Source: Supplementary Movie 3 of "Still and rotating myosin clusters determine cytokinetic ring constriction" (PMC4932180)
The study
The authors place dividing mammalian cells and fission yeast upright in microfabricated cavities, so that the whole cytokinetic ring lies in one focal plane, and follow the organisation and dynamics of actin and myosin within it.

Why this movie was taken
It is part of the basic description of the ring in fission yeast (Schizosaccharomyces pombe); no drug treatment is mentioned. The same ring is shown face-on in two greyscale panels: left, labelled Actin, CHD-GFP, which marks actin; right, labelled Myosin, Rlc1-mCherry, which marks myosin. Fission yeast rings were imaged with a 100x oil objective on a spinning disk microscope. Temperature 27°C. The printed clock is in mm:ss and runs from 00:00 to 39:30; 80 frames, so about 30 s apart. Scale bar 2 µm.

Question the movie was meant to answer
How do the size of the ring and the amount and distribution of actin and myosin along it behave over time during cytokinesis, and do the two markers behave alike?

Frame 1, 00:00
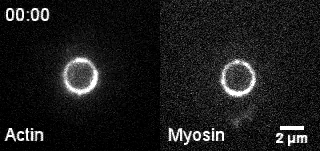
This fission yeast cell stands on end, so its whole division ring lies in one plane. Actin filaments, reported by CHD-GFP, form the ring's bundles. Rlc1-mCherry labels the regulatory light chain shared by the type II myosins Myo2 and Myp2, which pull on those filaments. From other work, cortical nodes carrying myosin and the formin Cdc12 are drawn together into the ring, which matures and then closes over roughly half an hour at this temperature. Septum-building enzymes lay down wall behind it, and this growth is thought to drive much of the ingression against turgor while the ring guides it. The movie asks whether actin and myosin are retained, lost or concentrated as the perimeter shrinks, and whether they do so together.

The ring is already assembled: both markers trace a closed circle without gaps, about 2.6 µm across. That is narrower than a typical cell (3.5–4 µm), so closure has probably begun, although the cell outline is not visible to confirm it. Myosin and actin occupy the same circle and are both clearly richer along one side, without separate clusters. A slight tilt could contribute to that asymmetry. The faint myosin signal outside the ring probably belongs to a neighbouring cell.

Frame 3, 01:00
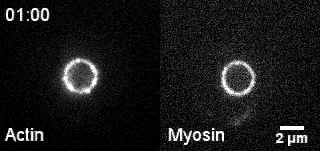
Actin is being rearranged around the ring within tens of seconds, while myosin changes more slowly. The actin-rich stretch seen at the start does not stay put: at 00:30 CHD-GFP is brightest on a neighbouring stretch, bulging slightly outward, and by 01:00 it is broken into several bright spots separated by dimmer stretches. Rlc1-mCherry shows no matching spots, so these are probably not contractile clusters of both proteins. Fast filament turnover could contribute, but CHD also binds the Arp2/3-built actin of endocytic patches, which in other work crowd around the division site and last only tens of seconds. The outward bulge fits patches on the membrane beside the ring, which would lack ring myosin.

On a coarser scale the two proteins still agree. Myosin remains richer on one side, less strongly than at 00:00, and the actin-rich stretch at 00:30 lies on that side, so part of the unevenness probably belongs to the ring itself. Both circles remain closed, and the ring narrows by perhaps 0.05 µm, close to what can be measured in one minute.

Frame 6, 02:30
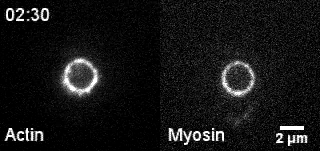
The ring is closing slowly while it remodels its actin. Myosin's circle narrows from about 2.6 to 2.5 µm across since 00:00, a small change but a steady one from frame to frame, so ingression was already under way. The actin spot bulging from the ring's outer edge is still bright at 01:30 but gone by 02:00, a lifetime compatible with an endocytic patch. Meanwhile CHD-GFP builds up along a neighbouring arc, about a third of the perimeter, peaks at 02:00 and has broken into smaller bright stretches by 02:30, when a small new projection appears outside the ring.

That arc overlaps the side on which Rlc1-mCherry is also richest, though the two peaks do not coincide exactly and myosin shows no build-up and break-up like actin's. The arc may therefore combine a stretch of ring rich in both proteins with patches beside it; CHD-GFP cannot separate the two. Myosin's overall dimming, shared by the neighbouring signal and the background, is probably mostly bleaching rather than loss from the ring.

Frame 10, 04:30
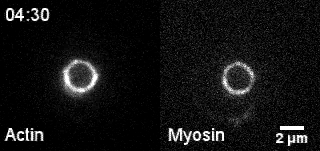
The ring keeps closing at the slow pace it has had since the start: both circles are about 0.1 µm smaller across than at 02:30, close to 2.4 µm, which is roughly 0.055 µm per minute. Both proteins stay on one closed, nearly circular path.

Short-lived actin structures continue to come and go on the ring's outer edge. The projection seen at 02:30 is gone by 03:00. At 03:30 CHD-GFP forms a thick, lumpy outward extension along the same side, which shrinks by 04:00, when a compact spot stands out nearby. By 04:30 the ring is smoother, with only a faint haze outside it. Repeated appearance within 30–60 s, always outside the circle, strengthens the case for endocytic patches at the ingressing membrane, although loose filament bundles remain possible.

Rlc1-mCherry never enters these projections, so they probably lie outside the contractile bundle. Myosin is not evenly spread within the bundle, however: the same side of the ring stays richer throughout, about twice as bright as the opposite side at 04:00. Ring actin tends to be richer there too, so the asymmetry is probably shared by the bundle, with tilt as a possible contributor.

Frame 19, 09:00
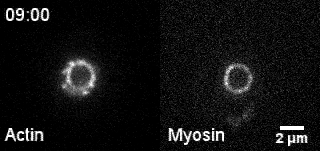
The ring is now clearly smaller. The myosin circle narrows from about 2.4 to 2.1 µm across, and the main actin circle shrinks with it. This is roughly 0.06 µm per minute in diameter, or 0.2 µm per minute in perimeter, with no obvious jump. Both circles stay closed and nearly round, so ingression is similar on all sides, as expected if septum growth and ring tension act all the way around.

Actin structures keep forming outside the contractile bundle, changing position from minute to minute. By 09:00 several CHD-GFP spots lie distinctly outside the narrower ring, near the radius it occupied earlier. This favours endocytic patches on the membrane behind the ingressing edge, though filaments shed from the bundle could look similar.

Rlc1-mCherry remains in one thin band without matching outer spots. Its richer sector persists but has shifted by about a sixth of the way around the ring since 04:30, and ring actin is often richer in the same place, so this unevenness is probably not a fixed tilt. The sector may be carried along the ring or rebuilt by exchange; frames 30 s apart do not decide. Myosin dims by about a fifth per length as the neighbour dims almost as much, so bleaching could hide myosin being retained or concentrated.

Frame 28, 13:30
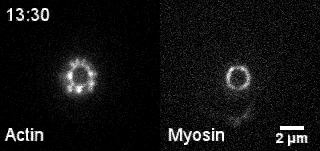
The ring closes somewhat faster than before while actin spreads into a broad collar behind it. The myosin circle narrows from about 2.1 to just under 1.8 µm across, roughly 0.08 µm per minute, and stays closed and nearly round.

The inner edge of the CHD-GFP signal moves inward with myosin, but its outer edge barely moves. A compact outer spot at 10:00 is gone by 10:30. From 11:00 spots and haze flank much of the ring, shifting between frames, and by 13:30 they surround it. Seen end-on, the membrane lining the growing septum would form a widening annulus outside the ring, so endocytic patches there, probably recycling membrane and wall enzymes, explain this best; in other work patches form on the cleavage furrow, mostly near its rim (PMC4833314). Shed filaments remain possible, but would have to leave myosin behind.

Rlc1-mCherry remains a thin band, but a persistent arc stands out from 10:00 to 12:00, about half again as bright as the ring's average, and ring actin is richer there too. The arc broadens and its centre shifts further around the ring by 13:30. Brightness per length holds roughly steady while the perimeter falls by about a sixth, so total ring myosin falls about as much, with neighbouring fading slight by now. Total CHD-GFP is no longer a good measure of ring actin.

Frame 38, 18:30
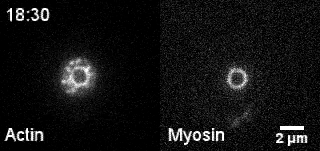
The ring keeps closing at a similar pace, and its own actin can now be told apart from the actin behind it. The myosin circle narrows from just under 1.8 to about 1.4 µm across, roughly 0.07 µm per minute, so the shorter perimeter has not slowed closure.

From about 15:30 CHD-GFP intermittently shows a thin inner circle the same size as the myosin circle, clearest at 17:30–18:30, when darker gaps separate much of it from spots farther out. This inner circle is probably the contractile bundle. The outer spots rearrange between frames while the collar's outer edge stays near 2.8 µm, as expected for endocytic patches on membrane already laid down by septation. Strands bridging the gap at 18:30 could be shed filaments or unresolved patches. The collar is wider on one side, yet the ring remains round and its centre hardly moves, so uneven patch activity or slight tilt is likelier than one-sided closure.

Myosin's richer sector moves further around the ring and weakens, leaving Rlc1-mCherry nearly even by 18:30. Its brightness per length begins to rise, by roughly a tenth, and its total falls by about the same fraction while the perimeter loses a fifth. With the neighbour no brighter, myosin is therefore probably beginning to be concentrated: most of it stays in the shortening ring.

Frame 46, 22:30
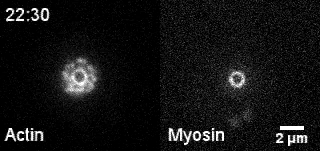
The ring keeps closing, at least as fast as before, and the actin collar behind it is renewed without moving inward. Myosin's circle narrows from about 1.4 to 1.1 µm across, roughly 0.08 µm per minute. The perimeter is now less than half its starting length, yet closure has not slowed. This argues against a speed that simply scales with perimeter and fits steady septum growth at the membrane edge.

The inner CHD-GFP circle shrinks with myosin and is distinct in most frames, supporting its identity as the contractile bundle. Discrete outer spots at 20:00 largely give way to haze by 20:30, and a new set stands near the collar's outer edge at 22:00. That turnover, well away from the ring, favours endocytic patches over shed filaments, though focus drift could blur some spots.

Rlc1-mCherry is now a thin, nearly even circle that brightens as it shrinks, by roughly 15% per length since 18:30, while the neighbour's signal is steady or slightly weaker. Total ring myosin falls by little more than a tenth as the perimeter loses about a quarter. Myosin is therefore being concentrated: most molecules stay in the shortening ring and only some leave.

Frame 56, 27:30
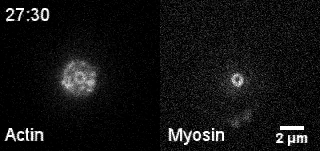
The ring keeps closing, and it now appears to disassemble as it shrinks. Myosin's circle narrows from about 1.1 to 0.7–0.8 µm across, roughly 0.06–0.07 µm per minute, so even a tightly curved ring neither stalls nor collapses.

Concentration of myosin comes to an end here. Rlc1-mCherry brightness per length peaks around 23:00–24:00 and is about a sixth lower by 27:30, although the neighbour's signal does not fade. Total ring myosin falls by more than a third while the perimeter falls by just under a third, so molecules are probably leaving at least as fast as the ring shortens; focus drift could account for part of the drop. The slight unevenness along the circle is close to noise at this size.

Ring actin is still visible as a small inner CHD-GFP circle, but it is fainter by 27:30. Its brighter side at 23:30–26:00 is unmatched by myosin at first and only loosely matched at 25:00–26:00, so it may combine overlapping patches with a local excess of ring filaments. The collar's spots keep turning over within an outer edge still near 2.8 µm, so patch activity continues across the septum membrane as the ring itself diminishes.

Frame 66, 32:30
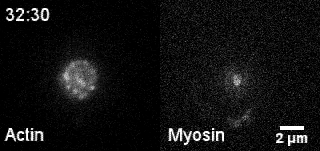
The ring has shrunk to the point where its opening can no longer be resolved, and it loses myosin quickly as it closes. A dark centre is still visible in the Rlc1-mCherry circle at 30:00, is barely discernible at 31:00, and is lost in a compact spot by 31:30. At the earlier rate the ring would now be about 0.4 µm across, close to the optical limit, so the spot fits steady closure but does not prove that the pore has sealed.

The steepest loss falls between about 28:00 and 30:00, when total ring myosin drops by more than a third, and the spot at 32:30 is clearly dimmer still than the 27:30 circle. The neighbour's signal persists throughout and even looks sharper, which strengthens the case for net myosin loss over bleaching alone. A faint haze around the spot could be released or out-of-focus myosin.

Ring actin shows as an inner CHD-GFP circle until about 29:30, but afterwards cannot be separated from surrounding spots. Those spots are rearranged from one frame to the next across a disc of nearly constant width, so patches probably now occupy almost the whole septum membrane.

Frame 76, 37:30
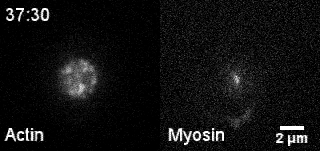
The division ring has probably reached the end of closure, leaving a small, weakening remnant of myosin at the centre of the septum. Extrapolating the earlier rate, the opening would reach zero at about 38:00. The Rlc1-mCherry spot shrinks no further than optical resolution allows, so it cannot show whether the pore has sealed. It looks diffuse at 34:00–35:00, then smaller and compact again by 36:30–37:30, which is probably focus or noise rather than reassembly. Overall it is dimmer than at 32:30–33:30 while the neighbour's arc persists, consistent with continuing myosin release, and a faint haze still surrounds it.

Actin behaves differently: CHD-GFP still fills a disc about 3 µm wide. A bright spot at 33:30–34:00 lies roughly 0.3–0.6 µm from the myosin remnant and is gone by 35:00; being off-centre and brief, it is more likely a patch than leftover ring, though so close to the centre that is not certain. By 37:30 several new clusters stand toward the disc's edge. Actin turnover across the new septum membrane therefore outlasts most of the contractile ring, probably supporting endocytosis and wall completion.

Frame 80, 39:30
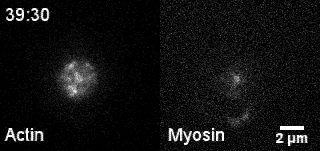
The contractile ring has come down to a fading myosin remnant at the septum's centre, while actin keeps turning over across the whole septum. The Rlc1-mCherry spot stays in place and is slightly dimmer by 39:30, with a faint haze around it. Some myosin therefore outlasts the predicted end of closure at about 38:00, so either the last opening closes late or disassembly trails it; the spot cannot show whether the pore has sealed.

CHD-GFP clusters lie mostly near the disc's rim from 38:00 to 39:00, changing position every 30 s, as expected for endocytic patches. A faint central actin spot at 38:00–38:30, and a brighter one at 39:30, coincide with the myosin remnant. These could be the last ring actin, though the late brightening without myosin favours a patch.

Over the movie, ring size fell steadily. Myosin stayed in one thin band, first with a richer sector that shifted around the ring, then nearly even; it became more concentrated from about 12:00 to 24:00 and was then lost. Actin shared that ring, and early on its uneven distribution, but also formed a dynamic population behind it whose signal persisted.

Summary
The fission yeast division ring is a bundle of actin filaments and type II myosin at the membrane edge, closing as septum wall is built behind it (known from other work). At 00:00 it is already a complete circle about 2.6 µm across, and it narrows steadily from the first minutes: about 2.4 µm at 04:30, 2.1 µm at 09:00, 1.4 µm at 18:30 and 0.75 µm at 27:30. The diameter falls at about 0.055 µm per minute until 09:00 and about 0.06–0.085 µm per minute afterwards. By 31:30 the opening is unresolvable, and a fading myosin spot remains at 39:30. Myosin stays in one thin, round band throughout.

Actin shares that band, but from the first minutes short-lived actin spots appear outside it. By 13:30 they form a collar whose outer edge stays near 2.8 µm while the ring shrinks inside it, and at the end they fill a disc of similar width. These spots are probably endocytic patches on the new septum membrane, which remains active as the ring dismantles.

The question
The movie answers partly. Ring size is clear: it falls steadily and the ring stays round (04:30, 18:30, 27:30). Myosin distribution changes: one sector is richer, up to about twofold, for the first quarter of an hour and shifts gradually around the ring; from about 18:30 the band is nearly even. Myosin amount has three phases. Until about 12:00 brightness falls, but the neighbour and background fade too, so bleaching explains much of it. From about 12:00 to 24:00 brightness per length rises by 40–50% while the neighbour is steady or slightly weaker: myosin is concentrated, because its total falls more slowly than the perimeter. After that it is lost, fastest around 28:00–30:00. The markers share the ring, and for about 13 minutes its uneven sector, but differ overall. Total CHD-GFP at the division site changes little after 09:00 while ring myosin drops to a small remnant, because actin also forms the outer population. That population prevents a reliable measure of ring actin, and one cell cannot show how typical this is.

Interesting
First, closure does not slow as the perimeter shrinks, and even quickens modestly after 09:00. Septum growth at the edge may set the pace rather than contractile units in series, although the rising myosin density could also help. I am confident of the rate here, much less of the cause. Test: compare rates after partially inhibiting glucan synthesis or myosin.

Second, actin spots occupy the septum membrane long after the ring has passed, rearranging within 30 s. They could recycle membrane and wall enzymes. Patches are likely: in other work endocytosis favours the furrow's rim during constriction, then becomes more active and slightly more frequent in the interior once the septum is full (PMC4833314). Shed filaments are not excluded. Test: image a patch marker such as Fim1 or Arp2/3 with ring myosin, or acutely inhibit Arp2/3 with CK-666.

Third, the ring stays round and nearly centred despite an uneven, shifting supply of both actin and myosin, and a central myosin remnant persists past the extrapolated closure time (about 38:00). Ingression may be evened out around the edge, and final disassembly may trail sealing. The shift of the richer sector could be slow movement along the ring, exchange of molecules or a changing tilt. Roundness is firm; the rest is tentative. Test: image myosin every few seconds, cut the ring locally with a laser, and image myosin alongside a membrane or septum marker.

